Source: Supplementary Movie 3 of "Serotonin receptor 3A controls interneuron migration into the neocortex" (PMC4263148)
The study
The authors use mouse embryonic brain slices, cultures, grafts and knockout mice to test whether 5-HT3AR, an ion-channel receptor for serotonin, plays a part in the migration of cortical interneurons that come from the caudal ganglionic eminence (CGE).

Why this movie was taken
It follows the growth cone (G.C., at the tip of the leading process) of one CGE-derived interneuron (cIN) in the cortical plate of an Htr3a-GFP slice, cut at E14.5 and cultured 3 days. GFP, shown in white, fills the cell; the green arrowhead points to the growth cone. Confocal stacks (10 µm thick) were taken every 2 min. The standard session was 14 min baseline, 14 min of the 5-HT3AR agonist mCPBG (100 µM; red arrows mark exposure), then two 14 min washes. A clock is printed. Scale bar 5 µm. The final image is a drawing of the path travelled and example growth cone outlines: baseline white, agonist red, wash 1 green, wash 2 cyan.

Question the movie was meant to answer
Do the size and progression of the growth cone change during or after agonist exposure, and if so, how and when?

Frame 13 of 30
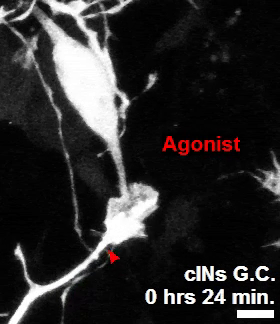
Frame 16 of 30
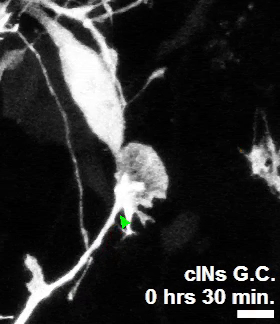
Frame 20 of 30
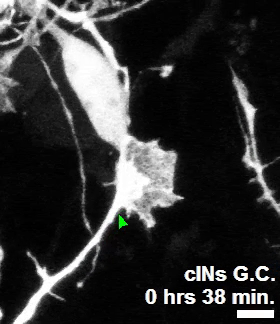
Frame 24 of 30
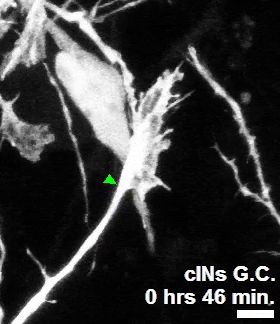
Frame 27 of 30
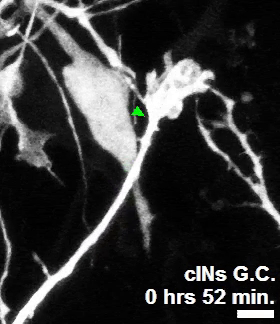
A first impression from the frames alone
The neighbour's process seems to vanish inside the fan and re-emerge later, so the enlarged 'growth cone' may be a two-cell composite. Seen: through frame 13 the neighbour's process runs from its soma into the cone and is at least as bright as the later lamella. In frames 15-23 no separate continuous bright line can be followed through the grey fan below the soma. At frame 24 a tapered, dimmer, spike-tipped process is exposed there and lasts through frame 28. GFP-dense fingers sit at the rear of the fan in frames 15-19. Inference: the neighbour may have withdrawn its process on contact and regrown it under the fan, the process may lie inside the dense base, or some rear lobes and fingers may be the neighbour's own tip. The last option would inflate the area rise, which is this movie's strongest candidate for an agonist effect. It would also mean that two cells remodelled together at a contact.

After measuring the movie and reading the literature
Neighbour's process mostly hidden behind overlapping growth cone
In one filmed pair of nerve cells, a neighbour's thin arm seems to vanish inside an enlarging growth cone and reappear later, but the flattened images would hide such an arm anyway, its far tip probably shortened or left focus, and overlap alone is unlikely to explain all of the enlargement.

This rests on one contact between one pair of cells. Z-planes, two-colour labels and a drug-free contact are unavailable, so who owns each lobe, and why the neighbour's tip shortened, remain untested.

The tracked growth cone turns towards the base of another GFP-positive interneuron and crosses it while enlarging. The reader's sequence is real but needs correcting. The neighbour's process stops projecting beyond the cone already at frame 9, and its side branch shrinks to a blob then. That frame is first contact, the agonist switch and the largest field change before wash 2. The tip zone is empty in 8 of 8 frames 14-21, faintly occupied in 22-23, and holds an exposed process in 24-28.

Losing sight of the process inside the fan proves nothing. It is dimmer than the lamella, contrary to the reader. Inserted into frames 14-23, the real later process altered only 0-19% of pixels inside the fan, in 40 of 40 combinations, but always left visible pixels beyond it. The missing tip is therefore the informative part: it had shortened, moved or left the imaged depth. At frames 28-29 the process shortens again by at least 5.4 um with no fan over it, and branch retraction is normal in migrating interneurons.

The rear fingers are probably the tracked cone's own. They contain saturated pixels in 5 of 5 frames; the neighbour's process has none in 11 of 11. The last rear lobe is joined to the tracked shaft and is lost while the neighbour's process remains.

Mean cone area is 35 um2 in baseline and 74 in frames 16-22. Removing all rear material and a 12-px corridor on the neighbour's path leaves 51, with 7 of 7 frames above the baseline mean and 6 of 7 above its maximum. The exposed process covers only 8.5-11.3 um2. Three results go the other way: an 18-px corridor leaves 46, equal to the baseline maximum; the agonist frames show no rise after removal; and area falls to 40-47 um2 after the crossing. Enlargement in this cell thus coincides with overlap as well as with wash.

The paper's passages on this experiment do not mention overlap. Its outline of about 102 um2 seems to include the rear lobe. One pictured knockout cone also crosses GFP processes, yet the knockout group does not enlarge. Touch-then-retract is known between same-type neurites. I rate this mainly as a projection ambiguity.

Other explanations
1. Neighbour's tip forms rear fingers and lobes and accounts for much of the area rise: about 12%. For: location; area falls after the crossing; subtraction could remove 59% of the rise (12-px corridor) or 73% (18-px) as upper bounds. Against: these corridors also remove the cone's own core; the exposed process covers only 8.5-11.3 um2; finger saturation, shaft attachment and lobe loss.

2. Focus or position change alone explains the tip's loss and return: about 20%. For: jump at frames 8-9, where the near-soma estimate moves about 4 px while the dim background cell stays put (<0.5 px); background cell dims from 50 to 8; soma median falls from 255 to about 230 late; new arms appear late. Against: proximal process and soma stay bright in frames 9-13.

3. Contact-triggered retraction then regrowth (a subset of tip shortening): about 12%. For: 1 of 1 contact. Against: agonist switch and field jump at the same frame; the neighbour's other branch shrank too; another shortening at frames 28-29 after the fan had left, although the tracked shaft still crossed it.

4. Process in frames 24-28 is a trailing fibre of the tracked cone: about 5%. Against: collinear with the neighbour's soma tip, like its earlier process in brightness, outlasts the lobe.

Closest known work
Nearest opened: PMC2959082 (passages), review: in mouse retinal horizontal cells and fly sensory neurons, same-type neurites often touch and then retract. Same: possible touch-then-retract between like neurons. Different: cell type, settled arbors, no cone enlargement. What would be left as new is this response between migrating CGE interneurons, which this movie does not establish.
PMC7642122 (opened, passages): migrating MGE interneurons repeatedly extend and retract leading process branches, so spontaneous retraction is ordinary; different cell class, no two-cell contact in the passages read.
PMC4263148 (source, opened): same movie and delayed enlargement; no discussion of overlap.
PMC3686152 (opened, passages): review; 5-HT3A associated with F-actin at growth cone tips; no overlap issue.
PMC5167520 (opened, no match to contact or repulsion words).
PMC4870373 (not opened, title and opening only): growth cone size against growth rate in Aplysia.
Searches found no direct match; they cover titles and abstracts of open papers only.

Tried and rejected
Missing line inside the fan as evidence of withdrawal: rejected, the inserted process is largely hidden in 40 of 40 combinations.
Neighbour as parent of the fingers: disfavoured by saturation and attachment, not excluded.
Composite as the whole cause of the area rise: not favoured; 7 of 7 wash frames stay above the baseline mean after the 12-px removal, but the 18-px removal leaves only the baseline maximum.
Movie 4 as a control: unusable, neighbours not shown.
Lateral stage drift at frames 8-9: the background cell moves <0.5 px; axial shift not excluded.
My first outline measurement picked up text; redone. My first insertion test covered only frames 20-23 plus two clipped cases; extended to frames 14-23.

